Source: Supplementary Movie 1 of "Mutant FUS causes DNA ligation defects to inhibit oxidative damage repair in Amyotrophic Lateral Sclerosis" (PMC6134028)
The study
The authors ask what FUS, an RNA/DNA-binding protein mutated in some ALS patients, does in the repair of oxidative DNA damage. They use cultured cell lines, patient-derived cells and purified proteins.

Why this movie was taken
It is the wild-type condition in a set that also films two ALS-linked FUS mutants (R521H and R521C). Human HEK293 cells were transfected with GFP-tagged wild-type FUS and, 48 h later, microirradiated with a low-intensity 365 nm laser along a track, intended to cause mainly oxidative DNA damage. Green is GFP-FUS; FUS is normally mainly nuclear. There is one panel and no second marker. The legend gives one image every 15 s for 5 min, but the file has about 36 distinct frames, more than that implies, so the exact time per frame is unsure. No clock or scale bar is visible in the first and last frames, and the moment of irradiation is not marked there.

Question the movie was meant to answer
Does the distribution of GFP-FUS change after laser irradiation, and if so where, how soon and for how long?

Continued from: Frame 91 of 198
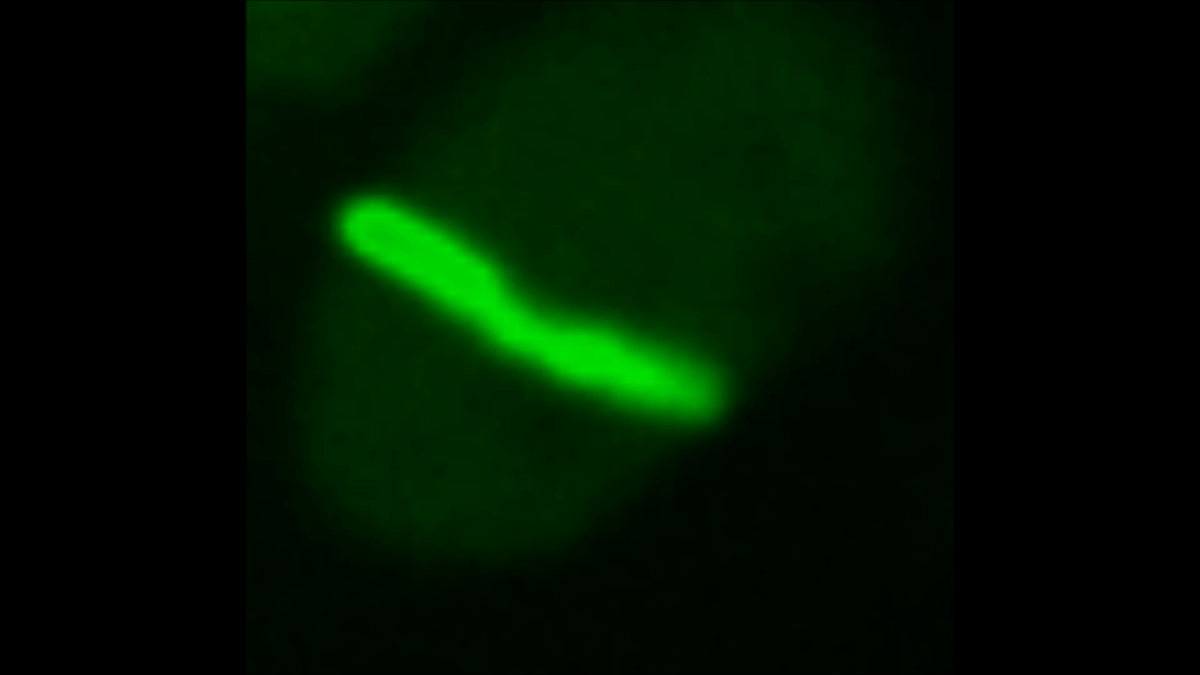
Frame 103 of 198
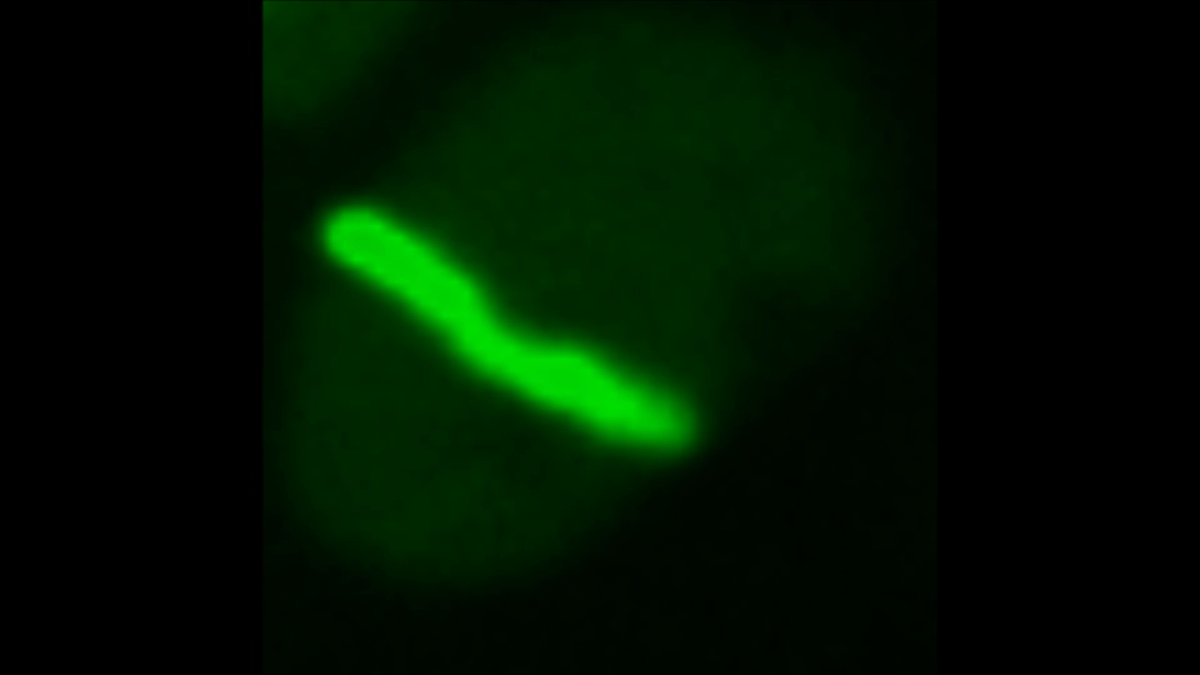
Wild-type FUS is probably still accumulating on the damaged chromatin, so my reading at frame 91 of roughly balanced capture and release now looks premature. Across two new images, probably tens of seconds, GFP-FUS broadens and strengthens in the patch beside the presumed nucleolus, the narrow middle thickens, and the far end fills closer to its tip. The densely loaded area grows by about a tenth. Patch, middle and far end gain mostly in the first image and keep that gain in the second, so capture is now slow and close to levelling off.

This recovery argues against sustained FUS release at the far end, which I raised at frame 79. Delayed filling of sparser binding sites, probably poly(ADP-ribose), could explain it, but the nucleus also moves and the track turns by about four degrees, so tilt may contribute. The near half is too close to the display limit to show any further gain.

The surrounding nucleoplasm does not refill and is now about 12% below its level at frame 19, while the neighbouring nucleus is not dimmer than it was then. Mobile FUS feeding the track is therefore the likeliest cause of the slow thinning, although the nuclear edge is slightly softer here, so a little defocus is also possible.

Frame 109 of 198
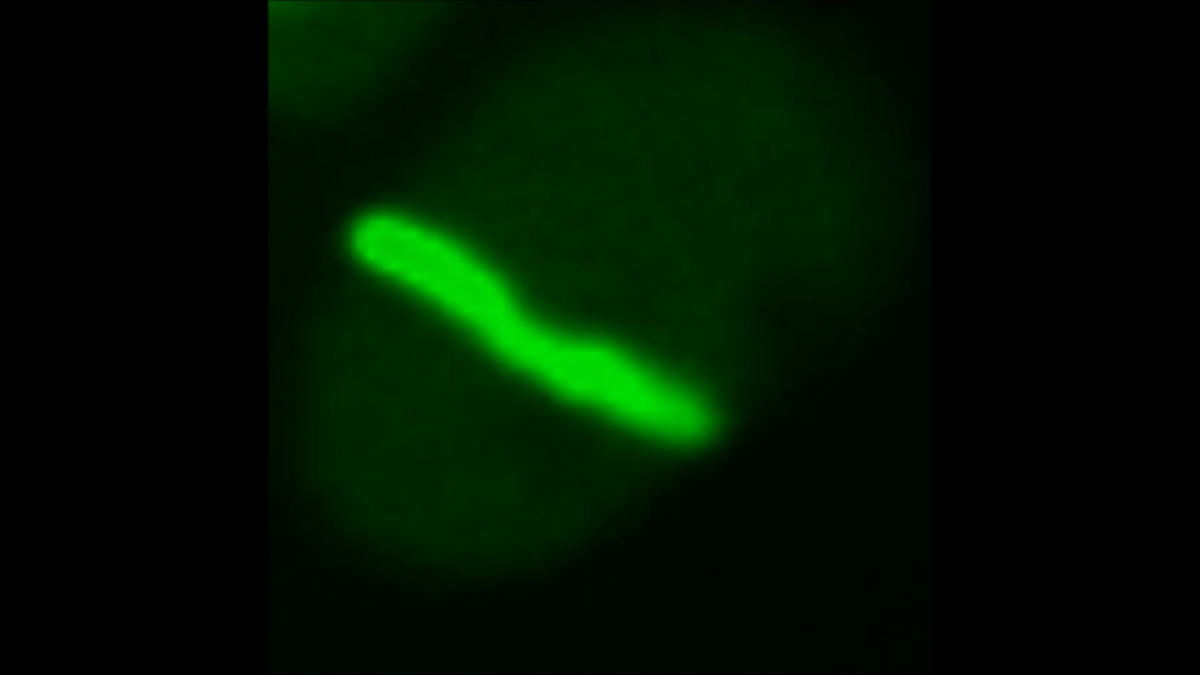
Wild-type FUS remains densely held on the damaged chromatin, with little net change in what is probably one new image. The patch beside the presumed nucleolus, the narrow middle and the far end keep most of the FUS they had gained by frame 103, so that filling was not a momentary fluctuation. No clear further gain follows. Capture and release may be nearing balance, but one image cannot establish a plateau, and the display limit still hides slow changes in the near half, including behind its slightly darker core.

The neighbouring nucleus shifts in the same direction as this one, so the movement is probably sample or stage drift. The track keeps its bend and its position within the nucleus, as expected for FUS retained on chromatin.

The nucleoplasm farthest from the track looks no dimmer, perhaps slightly clearer, which favours defocus over FUS depletion for the dimming I raised at frame 103. With the track still full, this is not evidence of FUS returning to the mobile pool.

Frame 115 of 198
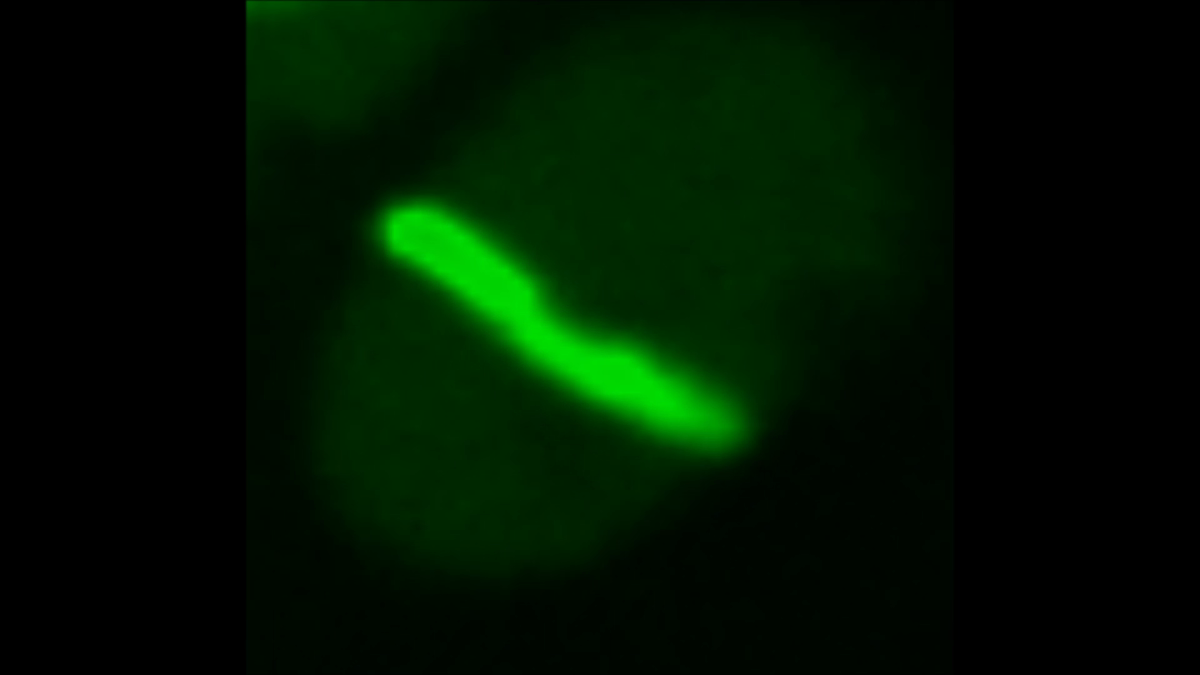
Wild-type FUS is still held on the damaged chromatin, but it no longer gains, and the sparsely loaded end has lost some. In what is one new image, the near half, the narrow middle and the patch beside the presumed nucleolus stay densely filled, while the far tip dims by about a tenth and the track as a whole loses roughly 2%. That end has faded and recovered before, so a slight tilt remains possible. The edge of the nucleus is no blurrier than in the last image, however, which makes a focus change a weaker explanation, and local FUS release cannot be dismissed. One image does not establish it.

The movie is now past its midpoint, perhaps near three minutes if it spans the stated five, or nearer five minutes at 15 s per image, and most captured FUS has not dispersed. Either its binding sites, probably poly(ADP-ribose), persist or are renewed, or bound FUS molecules help hold one another there. The display limit still hides slow change or exchange in the dense zones. The surrounding nucleoplasm does not clearly refill, consistent with continued retention.

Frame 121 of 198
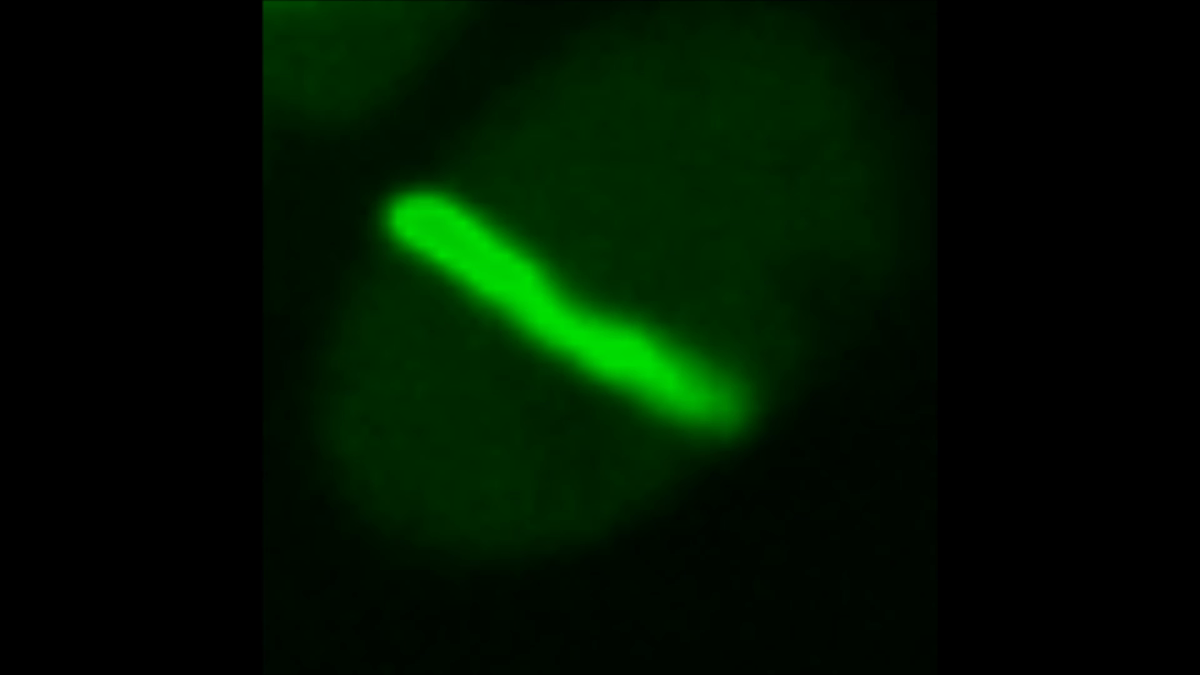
Wild-type FUS stays held on most of the damaged chromatin, but the far half of the track loses some for a second image in a row. In what is one new image, GFP-FUS falls by about 5% in the stretch just beyond the patch beside the presumed nucleolus and by a little more at the far tip, and the densely loaded area shrinks by about 7%. The near half, the middle and most of the patch remain densely filled. The nuclear edge does not blur, so defocus alone explains this poorly; tilt of that end, or release from sparser binding sites, fits better.

The sharp shoulder where the near half meets the narrow middle smooths out, and the track straightens. The middle itself does not gain FUS, so a slight relaxation or tilt of the nucleus is the simplest cause. The far end dims without widening, which gives no support to outward spread of FUS.

The surrounding nucleoplasm does not measurably refill, so any release is small. The display limit still hides modest changes in the densest zones.

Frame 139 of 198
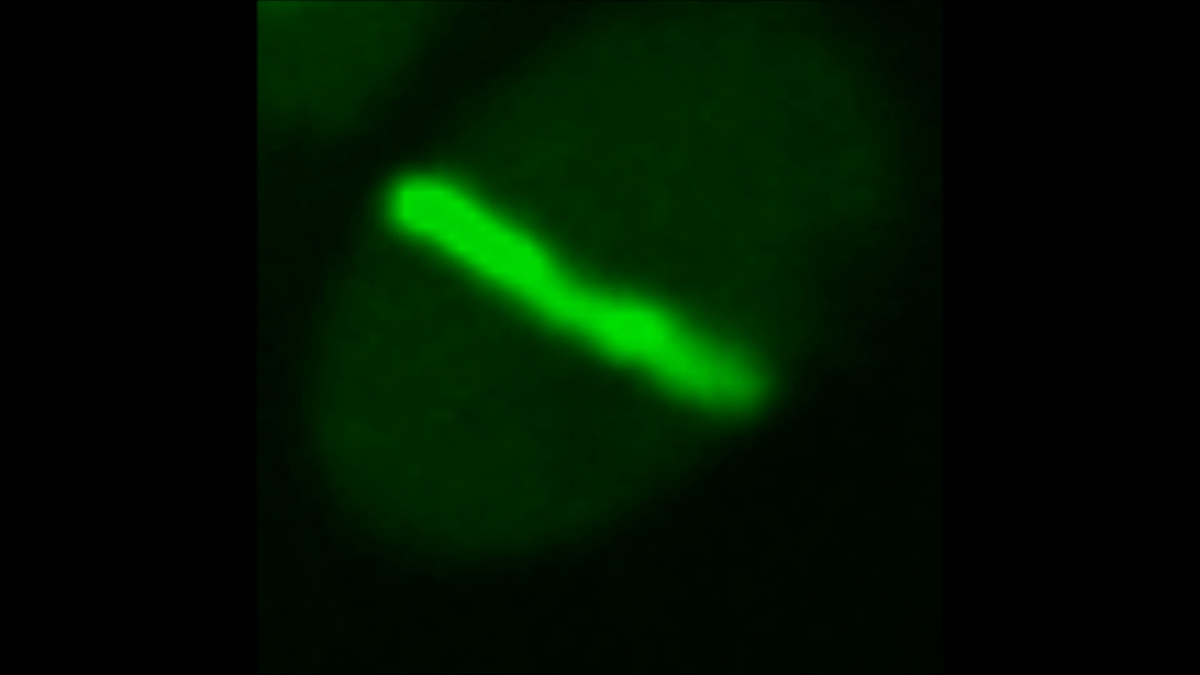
Wild-type FUS is still held along the whole damaged track, but its less loaded stretches may be starting to lose a little. Over about three new images, probably tens of seconds, the dense patch beside the presumed nucleolus contracts to a compact knot. The far end beyond it fades again, and the middle looks slightly thinner by the last image. The near half stays densely filled. Places that filled late or sparsely would show net loss first if binding sites, probably poly(ADP-ribose), were being removed, while the display limit would hide the same loss in denser zones. Bleaching or tilt could also contribute, especially since the far end has faded and recovered before.

The shoulder between near half and middle returns, so the smoothing at frame 121 was probably a passing change of nuclear shape or focus, not FUS filling the middle. The surrounding nucleoplasm does not clearly refill, so any release is small, and most captured FUS remains on chromatin.

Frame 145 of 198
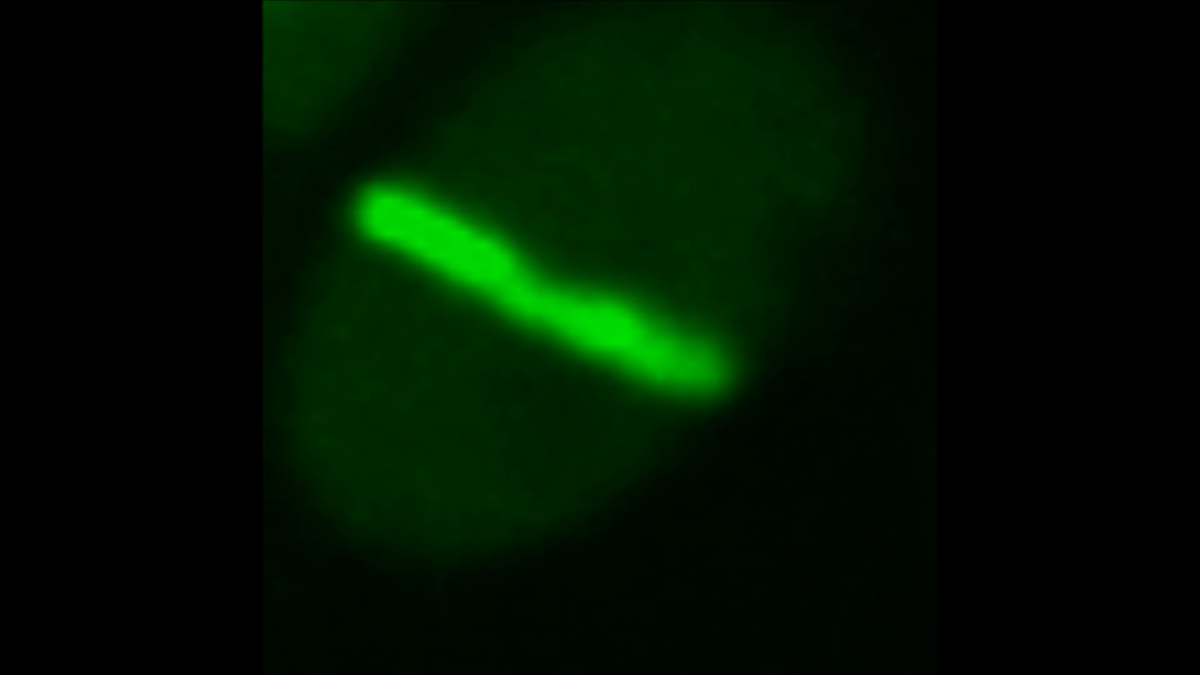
Wild-type FUS remains held along the whole damaged track, and the slow loss I suggested at frame 139 continues in the middle while the far end swings back. In what is one new image, the neck between the near half and the middle dims and narrows slightly again, and the track as a whole loses another 1 to 2%. The far end regains some GFP-FUS instead of fading further. Its repeated ups and downs are best explained by small tilts of the nucleus, which turns by a few degrees here, though brief rebinding from the mobile pool could also refill these sparser stretches.

The neck does not share that swing, so its loss is less easily put down to tilt. It filled late, and fewer poly(ADP-ribose) chains or other binding sites there would make it among the first places to show net release. Bleaching is an unlikely cause, because the unbound FUS in the surrounding nucleoplasm does not dim. Both nuclei drift together and the track travels with its nucleus. The nucleoplasm does not clearly refill, so any release is small, and exchange of individual FUS molecules would be invisible here.

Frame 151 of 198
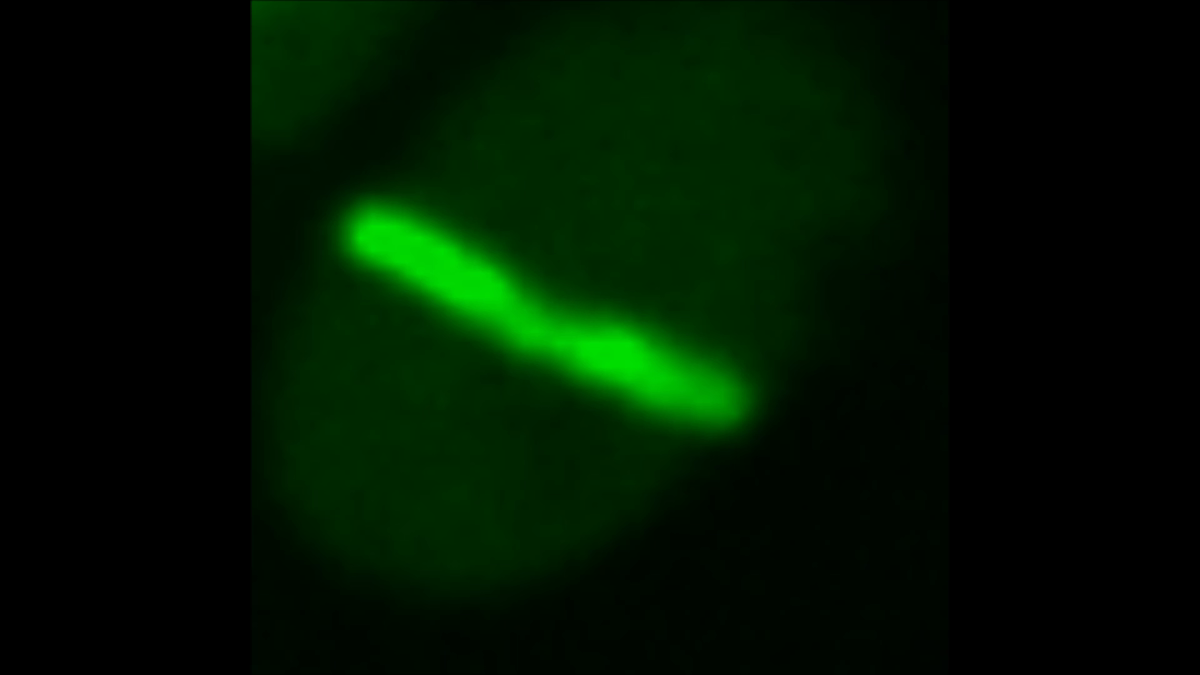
Wild-type FUS stays concentrated along the whole damaged track, but the neck between the near half and the middle has thinned again. In what is one new image, GFP-FUS drops there by about 5%, and the dense knot beside the presumed nucleolus draws back from the neck, undoing its extension at frame 145. The neck has now lost FUS in several images, so a slow net release is more likely than a passing flicker. The neck filled late, so it may hold fewer binding sites and show small losses of poly(ADP-ribose), or of another trap, first.

The dense core of the near half stays at the display limit and shows no clear loss. The whole view is enlarged by about 7% here, which softens its edges, so neither the blur nor the apparent drift and change in track size is reliable evidence of defocus, nuclear movement or FUS spreading. The far end does not fade further, so loss is not uniform along the track.

The surrounding nucleoplasm neither dims nor clearly refills, so bleaching does not explain the neck's loss, and most captured FUS remains on chromatin. The densely loaded area is nevertheless about a quarter smaller than at frame 103.

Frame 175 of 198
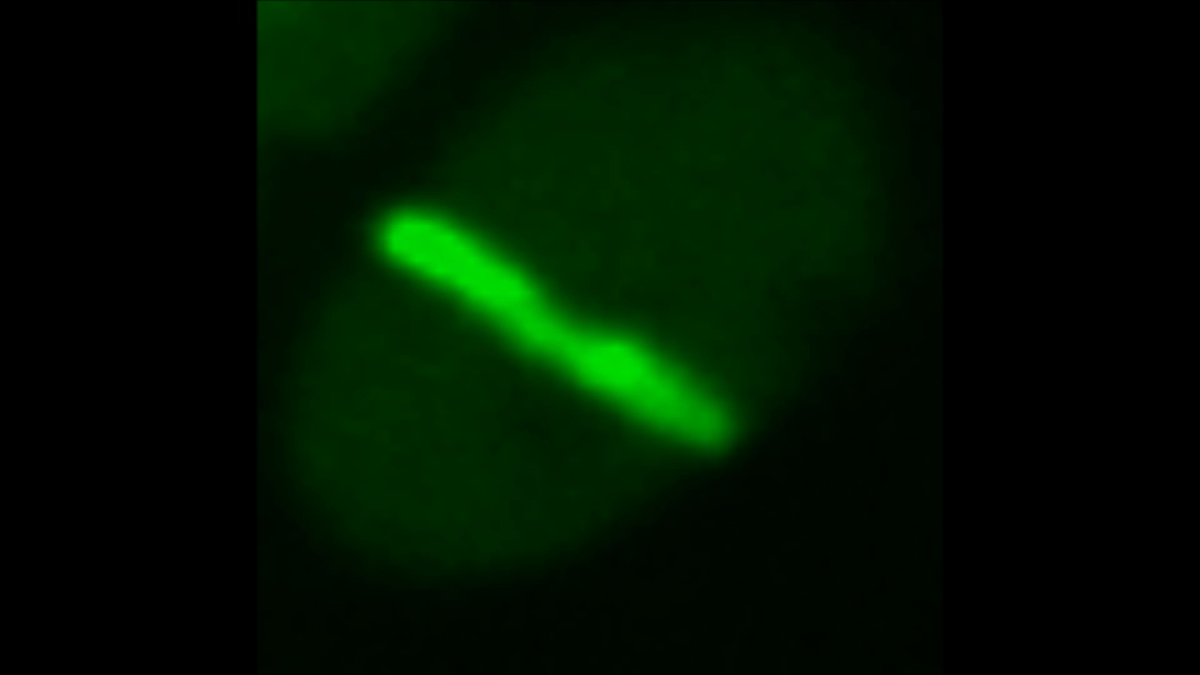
Wild-type FUS is still held along the entire damaged track, but slow net release continues. Over four new images, probably around a minute, the captured signal falls by about 6% and the densely loaded area by about a tenth. The neck stays continuous but does not regain the FUS it had lost by frame 151. The dense knot beside the presumed nucleolus shrinks and then recovers, and the far end fades and recovers only in part. Those swings fit tilt, perhaps with some FUS rebinding, on top of a downward trend. The nucleoplasm does not dim, so bleaching is an unlikely cause, and gradual removal of binding sites, probably poly(ADP-ribose), is a plausible one.

The track also turns by about six degrees and shortens by about 3% after the change in view size is allowed for. The nucleus itself turns in the same sense by about four degrees, so chromatin-held FUS is mostly being carried along, and fading tips may account for some of the shortening.

The near half narrows slightly, the first hint that release reaches the densest zone, though the display limit hides most of its change. The nucleoplasm does not clearly refill, so late in the movie most captured FUS remains at the damage.

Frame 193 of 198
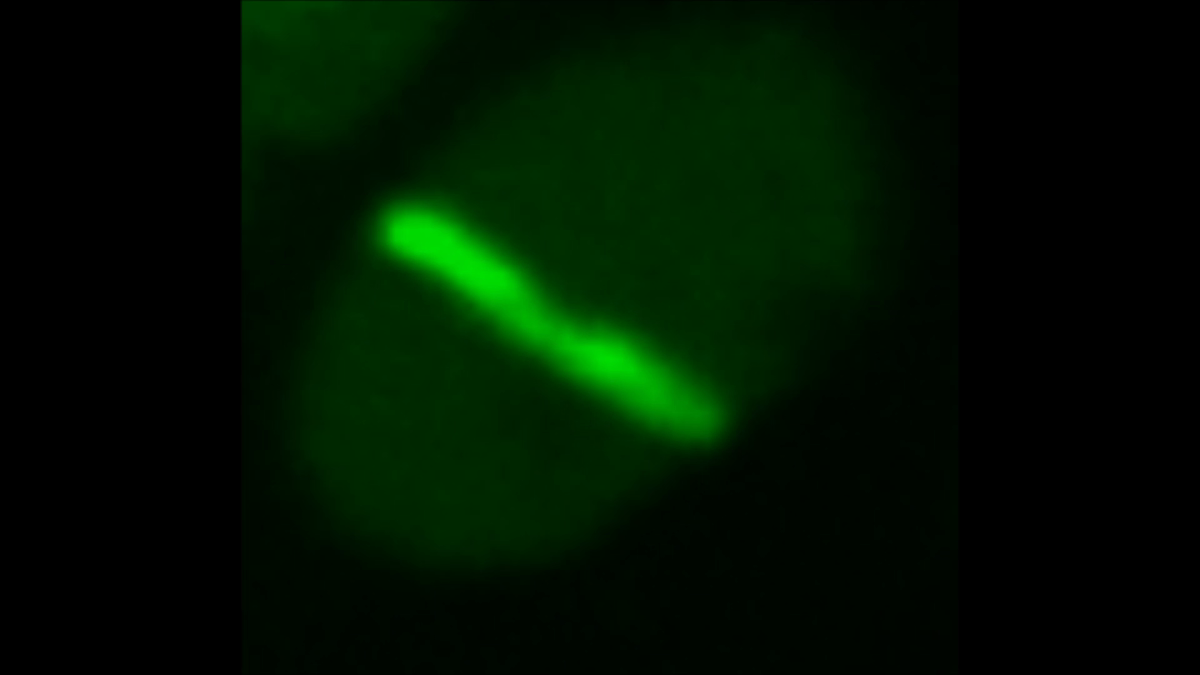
Wild-type FUS still marks the whole damaged track, but release now clearly outpaces capture. Over three new images, probably under a minute, the captured signal falls by about a tenth and the densely loaded area by about a third, the largest loss so far. The dense core of the near half narrows, the knot beside the presumed nucleolus shrinks and dims, the neck thins further, and the far end fades. Most of this happens in the first two images, with little change in the last. The loss runs one way and reaches the densest zones, extending the decline already seen at the neck.

Turnover of poly(ADP-ribose) by PARG, known from other work, could remove binding sites as repair proceeds; FUS gathering at laser damage is transient in other cells too (PMC4560800, PMC10971167). Bleaching or defocus explains it poorly, because neither the nucleoplasm nor the neighbouring nucleus dims and the nuclear edge is about as sharp as before. The nucleoplasm is marginally brighter, as returning FUS would predict, but the rise is too small to separate from imaging drift. Near the end of the movie, most captured FUS remains on chromatin, and full dispersal lies beyond what has been filmed.

